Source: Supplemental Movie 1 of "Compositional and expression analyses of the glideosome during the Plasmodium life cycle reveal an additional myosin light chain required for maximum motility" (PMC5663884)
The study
The authors examine myosin A (MyoA), a motor protein of malaria parasites, where it is found in the life cycle, and its partner proteins, including the light chain MTIP and a light chain called ELC.

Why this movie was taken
It is an in vitro motility assay with purified proteins; no cells are filmed. Plasmodium falciparum MyoA, made in insect cells together with its light chains, is fixed to a coverslip, and actin filaments labelled with rhodamine-phalloidin (bright; a single fluorescence channel in a dark red to white colour scale) are put on top. The assay tests movement with ATP; whether ATP is present from the first frame is not stated. Four panels: left, MyoA with MTIP; right, MyoA with MTIP and ELC. Top (N/C), myosin captured on nitrocellulose; bottom (Ab), captured by an anti-His antibody. Myosin loading concentrations differed between conditions. Frames are about 0.2 s apart, with a printed clock from 0.0 to 25.8 s; 23 °C. Scale bar 5 µm.

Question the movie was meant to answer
How do actin filaments behave on MyoA surfaces, and does this depend on light chain composition or capture method?

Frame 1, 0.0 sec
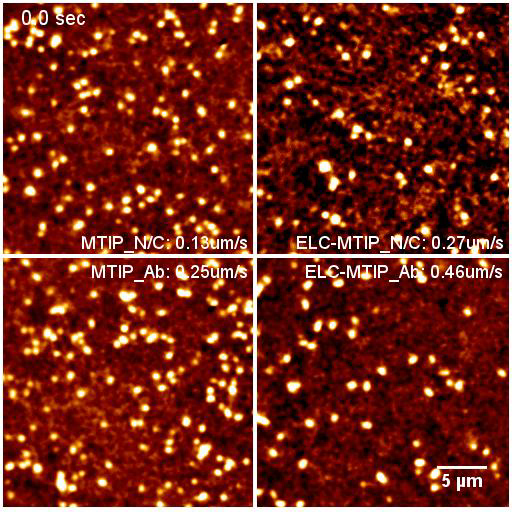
Purified MyoA motors, fixed to glass, are holding short actin filaments that they should push along if they have ATP. In the parasite, MyoA is anchored beneath the plasma membrane through MTIP and pulls actin rearward, driving gliding and host-cell invasion. Each motor binds actin, swings its light-chain-binding neck as a lever during the ATPase cycle, then lets go when new ATP binds; here the geometry is inverted, so the actin should travel. MTIP binds near the end of the neck, and ELC probably occupies and stiffens the segment closer to the motor head, as in other myosins. Antibody capture may leave more heads free to work than adsorption to nitrocellulose.

The rhodamine-phalloidin-labelled filaments already lie on all four surfaces, mostly as compact spots of a micron or less, so their length and direction are barely resolved. More filaments sit on the MTIP-only surfaces, but myosin loading differed, so this does not rank actin affinity. One frame cannot separate rigor binding from active sliding. The printed speeds, 0.13 to 0.46 µm/s, are the authors' measurements; if sustained, they predict paths of roughly 3 to 12 µm over the movie, longest with ELC and antibody capture.

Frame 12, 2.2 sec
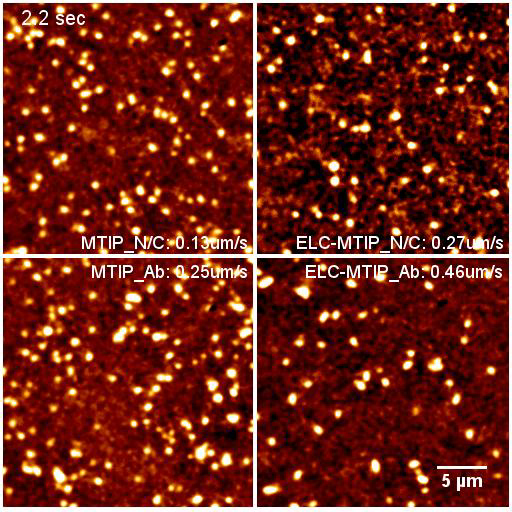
MyoA is sliding actin, so ATP must already be present and the motors are cycling rather than locked in rigor. On the antibody-held MyoA with MTIP and ELC, many filaments advance about 1 µm in 2.2 s, near the authors' 0.46 µm/s. One neighbouring pair shifts steadily together, while others travel in different, even opposite, directions. That rules out flow or stage drift, and steady progress argues against diffusion. Each filament's polarity probably sets its heading, with randomly placed motors all walking toward its barbed end, so the pointed end leads.

With ELC on nitrocellulose, filaments mostly move shorter distances, and some hardly at all. MTIP alone is enough to move actin: on antibody, most filaments already advance, typically about 0.4 µm, whereas on nitrocellulose many stay almost in place, where the expected path is only about 0.3 µm. A stiffer ELC-bound neck could lengthen each stroke, though faster release from actin would also raise speed. On nitrocellulose, damaged or badly oriented heads may act as a brake. These are guesses; this interval shows only displacement.

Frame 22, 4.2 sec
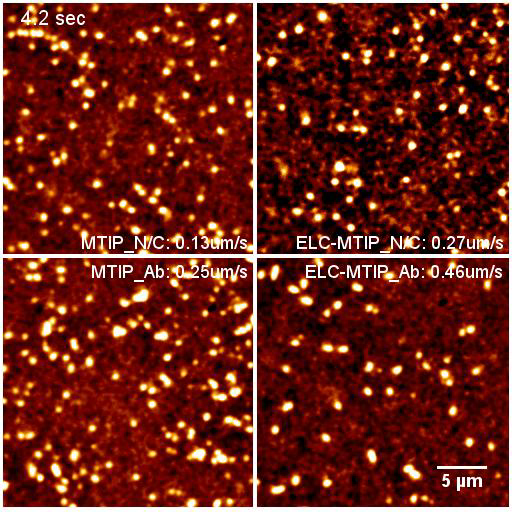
MyoA keeps cycling, and the antibody-held MyoA with both light chains still moves actin fastest. Most filaments there advance another 0.7–1.1 µm in 2.0 s, in differing directions, so the motors sustain roughly 0.35–0.55 µm/s rather than giving one initial burst. With MTIP alone on antibody, filaments again make real progress, often about 0.4–0.5 µm, so slower cycling or shorter strokes fit better than arrest; on nitrocellulose, most barely shift.

The ELC–MTIP nitrocellulose surface is mixed: one bright filament creeps about 0.6 µm while its neighbour and others stay put, as if locally held by heads that do not release. Another filament stays bound until 3.6 s, then is gone by 3.8 s, more likely detaching than bleaching. Blurred filaments also appear and jump too far for this motor, probably diffusing near the surface. Short filaments span few heads, so if all let go together the filament can escape; these jumps should not count as sliding.

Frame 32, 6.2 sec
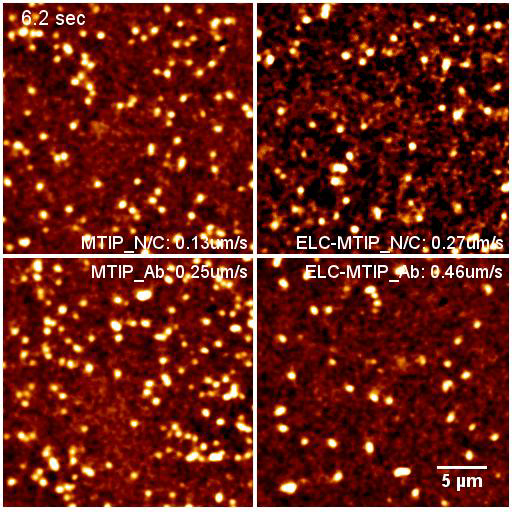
MyoA keeps working at a steady pace, and the new detail is how unevenly the nitrocellulose surface with both light chains handles actin. One filament there advances about 1 µm in 2.0 s and another about 0.8 µm, while several nearby stay put. Functional motors are therefore present, and the lower mean speed there may partly reflect filaments held by non-releasing heads, rather than every MyoA cycling slowly.

Binding is also reversible there: a filament lands beside a stalled one by 4.6 s and then barely moves. A nearby filament sits still until about 4.4 s, slides almost 1 µm by 5.6 s at about 0.7 µm/s, and is missing by 5.8 s. A held filament can thus be set free to run, and it probably left when too few heads still gripped it.

Antibody-held MyoA with both light chains moves most traceable filaments 0.7–1.1 µm, in differing directions. With MTIP alone on antibody, several advance about 0.5 µm and others stall; on nitrocellulose most move 0.3 µm or less. The ranking holds, but cannot separate stroke size from release rate.

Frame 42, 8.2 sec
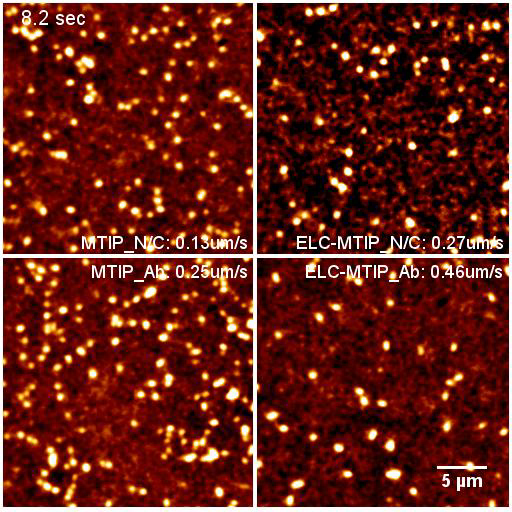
MyoA sets each filament's heading independently, and the antibody-held surface with both light chains now shows this well: two filaments run almost head-on, each covering 0.8–1 µm in 2.0 s, so the gap between them shrinks from about 6 to 4 µm. Two others that started about 1.5 µm apart take different headings. The same lawn of motors can thus drive actin in opposing directions, as expected if each filament's own polarity steers it. Filaments also land there: one touches down at 8.0 s just over 1 µm from a sliding filament. Not every contact becomes movement: a bright filament lands by 6.8 s and then hardly advances, perhaps caught by a few heads that grip without cycling.

With both light chains on nitrocellulose, stalled filaments keep exchanging with solution. One lands by 6.6 s and barely shifts; a nearly static neighbour disappears between 7.2 and 7.6 s, and another by 8.2 s. Some of the holding bonds are therefore reversible, which weakens the idea that permanently locked heads explain every stall.

MTIP-only motors still move many filaments about 0.4–0.7 µm on antibody and 0.1–0.4 µm on nitrocellulose.

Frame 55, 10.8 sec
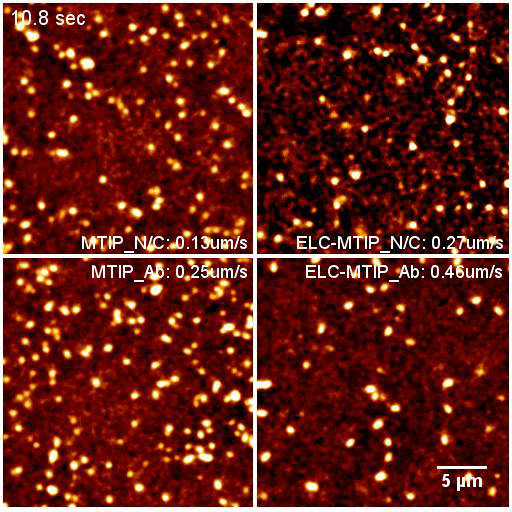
MyoA is now moving some actin on nitrocellulose almost as fast as on antibody, so the slower average there partly reflects stalled filaments. With both light chains on nitrocellulose, one filament travels about 0.9 µm in 1.8 s, then is gone by 10.4 s. A neighbour covers about 0.8 µm over the whole interval, while another beside it and several elsewhere stay put. Release therefore ends some productive runs as well as stalls, as expected if a short filament is held by only a few briefly attached heads. One of two adjoining stalled filaments also leaves by 9.0 s, while newcomers land and mostly sit still.

Antibody-held MyoA with both light chains keeps its pace, moving many filaments 1.0–1.4 µm in 2.6 s. The two running head-on never meet: one blurs at 10.6 s and is gone by 10.8 s, still about 2 µm short, so productive runs can end in release here too. The filament that landed at 8.0 s overlaps its sliding neighbour from 8.6 s. A separate spot then appears about 1 µm away within one 0.2 s step at 10.0 s, too sudden for sliding, so release and rebinding or a tethered swing is likelier than a crossing.

MTIP-only motors remain slower, about 0.3–1 µm on antibody and 0–0.6 µm on nitrocellulose.

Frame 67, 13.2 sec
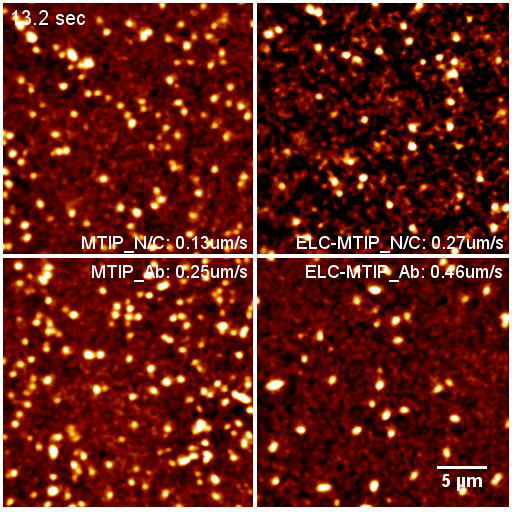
On nitrocellulose, MyoA with both light chains drives actin in stop-start fashion, so sliding and stalling are not fixed properties of separate filaments. One filament barely moves until 11.6 s, then advances about 0.8 µm by 12.8 s. Another slides about 0.6 µm by 12.0 s, near the antibody pace, then nearly halts, while its neighbour never moves. Heads that grip and later release probably cause these pauses, each short filament sampling a local mix of cycling and poorly oriented motors. In another system, adding a few long-bound mutant heads to working muscle myosin likewise gave pauses between runs (PMC5524339).

Binding continues there too: one filament lands by 11.6 s and stays put. Another appears beside a stalled filament by 12.0 s and seems to shift over 1 µm in 0.4 s, too fast for this motor, so it was more likely a tethered swing or a replacement.

Antibody-held MyoA with both light chains shows steadier progress, commonly 1–1.4 µm in 2.4 s. MTIP-only motors still lag, about 0–1 µm on antibody and 0–0.6 µm on nitrocellulose.

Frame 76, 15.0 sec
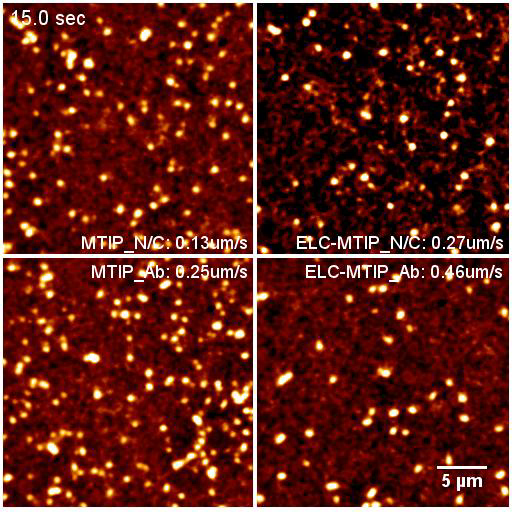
MyoA holds actin only loosely on nitrocellulose, so binding, sliding and release can all be seen among close neighbours. With both light chains there, one filament slides about 1.1 µm in 1.8 s, as fast as on antibody, while another within 4 µm stays fixed. Beside that fixed filament, a third appears to jump about 1.5 µm between 13.6 and 13.8 s, more likely a replacement or tethered swing than motor work; the filament then seen there slides about 0.7 µm by 15.0 s, at over 0.5 µm/s, so cycling heads engage it almost at once. A member of a stalled pair leaves by 13.8 s, while a blurred cloud of actin hovers nearby and vanishes by 14.4 s, probably without finding enough heads.

Antibody-held MyoA with both light chains mostly drives filaments 0.7–1.2 µm, yet one barely moves, so antibody capture reduces stalling without abolishing it. With MTIP alone on antibody, two neighbours converge into one elongated spot, and most filaments move 0–0.8 µm; on nitrocellulose, 0–0.4 µm.

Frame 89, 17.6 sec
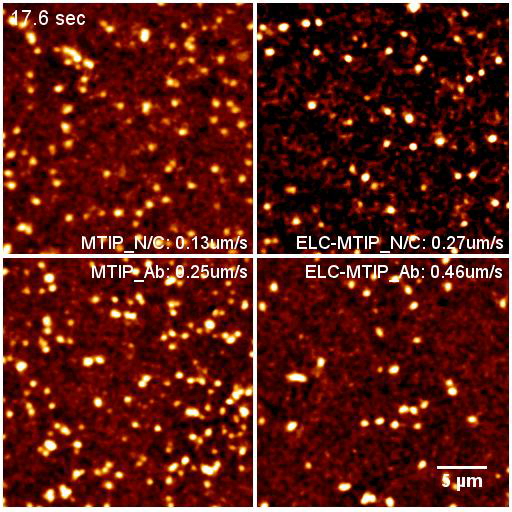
MyoA with both light chains handles each filament separately on nitrocellulose, even where filaments nearly touch. Two neighbours there slide along different headings, one a steady 1.1–1.2 µm in 2.6 s and the other about 0.8 µm. A third filament lands between them by 15.8 s and is gone by 17.2 s without clearly disturbing either, so the landing filament probably met few productive heads. Elsewhere, two bright filaments hold still throughout, while a third stays almost fixed until 16.8 s and then vanishes by 17.2 s. Stalls therefore last from about a second to beyond this interval, suggesting different numbers or states of holding heads.

Antibody-held MyoA with both light chains keeps its pace: about half the traceable filaments advance 1.2–1.6 µm and most others 0.6–1.1 µm, but two scarcely move. With MTIP alone on antibody, one elongated spot resolves into two filaments about 1.2 µm apart, as expected if overlapping filaments are driven by their own polarities, although which is which is lost in the overlap. On nitrocellulose, MTIP-only motors mostly move actin 0–0.5 µm, so the ranking is unchanged.

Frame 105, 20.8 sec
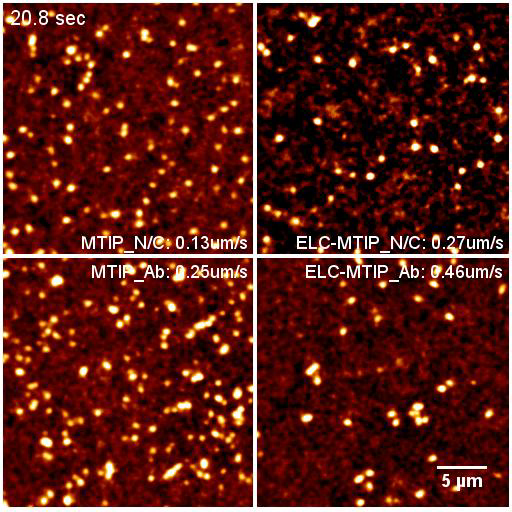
On nitrocellulose, MyoA with both light chains still powers full-speed sliding, but each filament is interrupted at different times and places. Among three neighbours, one slides steadily about 1.5 µm in 3.2 s, matching the antibody pace. The middle one stays fixed, and the third covers most of its 1 µm by 19.2 s, then nearly stops. It halts almost 2 µm from the fixed filament, so local heads that grip without releasing are a likelier cause than collision. Another filament slides about 1.2 µm by 19.2 s, then only 0.4 µm more. Exchange continues: one filament leaves by 18.2 s, another by 18.6 s, and a newcomer lands by 19.2 s and barely shifts.

Antibody-held MyoA with both light chains moves most traceable filaments 1.1–1.7 µm. A sliding filament there reaches a stalled one and overlaps it from about 18 s, joined by a third. By 20.8 s the cluster is loosening, and a bright filament lies beyond the stalling point on the mover's original heading. It probably slid past, though identities blur in the overlap. With MTIP alone, filaments move about 0.5–1.1 µm on antibody and 0–0.5 µm on nitrocellulose. After some 20 s, no condition clearly slows, so ATP probably is not running low.

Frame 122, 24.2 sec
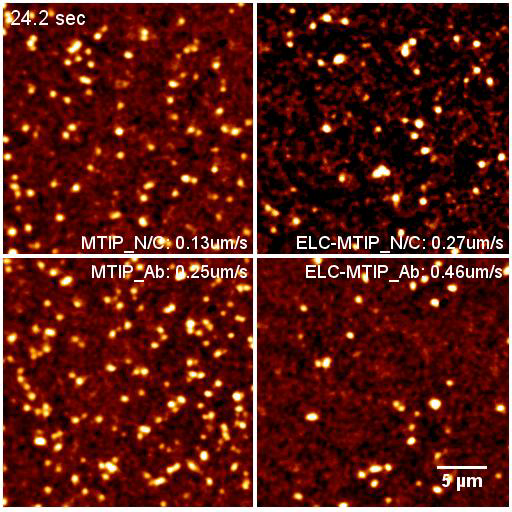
On nitrocellulose, MyoA with both light chains lets a stalled filament start at full speed, which favours a releasable brake over slow motors. The filament that had slid and then nearly stopped by 19.2 s holds almost still until about 23.0 s, then slides 0.8 µm by 24.2 s; probably one or a few gripping heads let go and the cycling heads already bound took over. Another slides about 1.9 µm in 3.4 s, averaging nearly 0.6 µm/s but in uneven steps, ending some 2 µm from a filament that never moves.

Binding stays reversible: two filaments land by 21.4 s and converge, while a long-stalled one is gone by 22.8 s, leaving a newcomer that had landed beside it at 22.4 s. A further pair closes into one spot, which could be overlap or the start of a crossing.

Antibody-held MyoA with both light chains spreads a compact cluster into separate filaments, as independent polarities predict. Productive runs stall there too: a bright filament slides about 0.5 µm by 21.8 s, then stays fixed to 24.2 s. MTIP-only motors move most filaments about 0.3–1 µm on antibody and 0–0.7 µm on nitrocellulose.

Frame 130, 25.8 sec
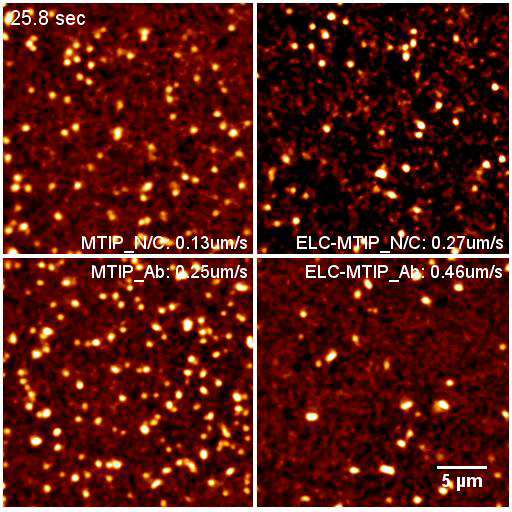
MyoA keeps sliding actin to the end of the movie, with no overall slowdown of the moving filaments. On antibody, MyoA with both light chains moves most traceable filaments about 0.5–1 µm in 1.6 s. A few stay fixed, including the bright filament that stalled earlier, so antibody capture does not abolish stalling.

With both light chains on nitrocellulose, exchange dominates. One filament lands by 24.4 s, stays still for about 0.8 s and is gone by 25.6 s; another lands by 24.8 s and remains fixed. The restarted filament is gone at 24.4 s while another appears over 1 µm away, too far for sliding, so it was released and replaced or swung on a tether. A filament fixed throughout the previous interval starts near 24.8 s and slides 0.5 µm. MTIP-only motors move actin about 0–0.6 µm on antibody and mostly 0–0.4 µm on nitrocellulose.

Across the movie, bound filaments become fewer on every surface, by roughly a fifth to nearly a half, probably because release outpaces landing. MTIP alone supports motion, ELC accompanies faster sliding on both surfaces, and antibody capture raises speed, probably by leaving fewer gripping heads. A stiffer, ELC-supported lever is plausible, but speed alone cannot distinguish longer strokes from faster release, and myosin loading differed.

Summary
MyoA fixed to glass uses ATP to cycle between binding actin, swinging its light-chain-supported neck and letting go, so free actin filaments slide over it. In the parasite, the anchored motor pulls actin rearward to drive gliding. By 2.2 s filaments move in different, even opposite, directions, which rules out flow and shows the motors are cycling; each filament's polarity probably sets its heading. Antibody-held MyoA with MTIP and ELC moves most traceable filaments at roughly 0.35–0.55 µm/s throughout, and a few stay bound for over 20 s along paths of about 10 µm.

With both light chains on nitrocellulose, sliding is stop-start: some filaments match the antibody pace, others stall, and stalled filaments start sliding near 4.4, 11.8 and 23.0 s. Filaments also land and leave throughout, as expected when few heads hold short actin. MTIP-only motors move actin more slowly, slowest on nitrocellulose. Moving filaments do not clearly slow by 25.8 s, so ATP probably remained sufficient, but bound filaments become fewer on every surface.

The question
The movie answers this partly. It shows clearly that MyoA with MTIP alone moves actin, and that motion is faster with ELC on both surfaces and faster with antibody than with nitrocellulose. Comparing 0.0 with 2.2 s, then 2.2 with 4.2 s, already shows the ranking, and intervals through 24.2 s repeat it. The printed speeds (0.13 and 0.25 µm/s without ELC, 0.27 and 0.46 with it) are the authors' measurements. On antibody, typical tracked speeds agree; on nitrocellulose they are somewhat lower when stalled filaments are counted. Another laboratory also found that the native ELC roughly doubled PfMyoA speed over MTIP alone, and read this as a longer effective lever (PMC5702669). Each condition appears here as one field and myosin loading differed, so cause is less secure. Speed alone cannot separate a longer stroke from faster release, and a stiffer ELC-bound neck remains a hypothesis.

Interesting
1. MyoA with both light chains on nitrocellulose stalls and restarts the same filament (11.6–12.8 s; slowing by 19.2 s and restarting at 23.0 s). Filaments are nearly still in about 40% of 1.2 s stretches there, against 9% on antibody. A few gripping heads may act as a releasable brake, but the median speed while running is also lower (about 0.36 against 0.48 µm/s), so pauses are not the whole difference. I am confident of the pauses, moderately of the cause. Test: score pauses and running speed separately, after removing ATP-insensitive heads or adding known fractions of inactive MyoA.

2. Filaments land and leave within seconds, even during productive runs (one is gone by 10.4 s after sliding 0.9 µm; one on antibody by 10.8 s). Losses are more frequent from nitrocellulose than from antibody. MyoA probably spends little of each cycle bound, so short filaments escape; duty ratios near 12% with both light chains and 20% with MTIP alone were estimated elsewhere (PMC5702669). I am fairly sure of exchange, less of its cause, since bleaching or loss of focus could mimic some losses. Test: vary motor density, filament length and methylcellulose, with bleaching controls.

3. Antibody-held MyoA lets filaments overlap and come apart: with both light chains, a mover probably passes a stalled filament (18–20.8 s), and with MTIP alone two converging filaments merge and separate (13.2–17.6 s). Contact may therefore not block motion, but identities are lost in the overlap, so this is tentative. Test: two-colour, polarity-marked filaments.

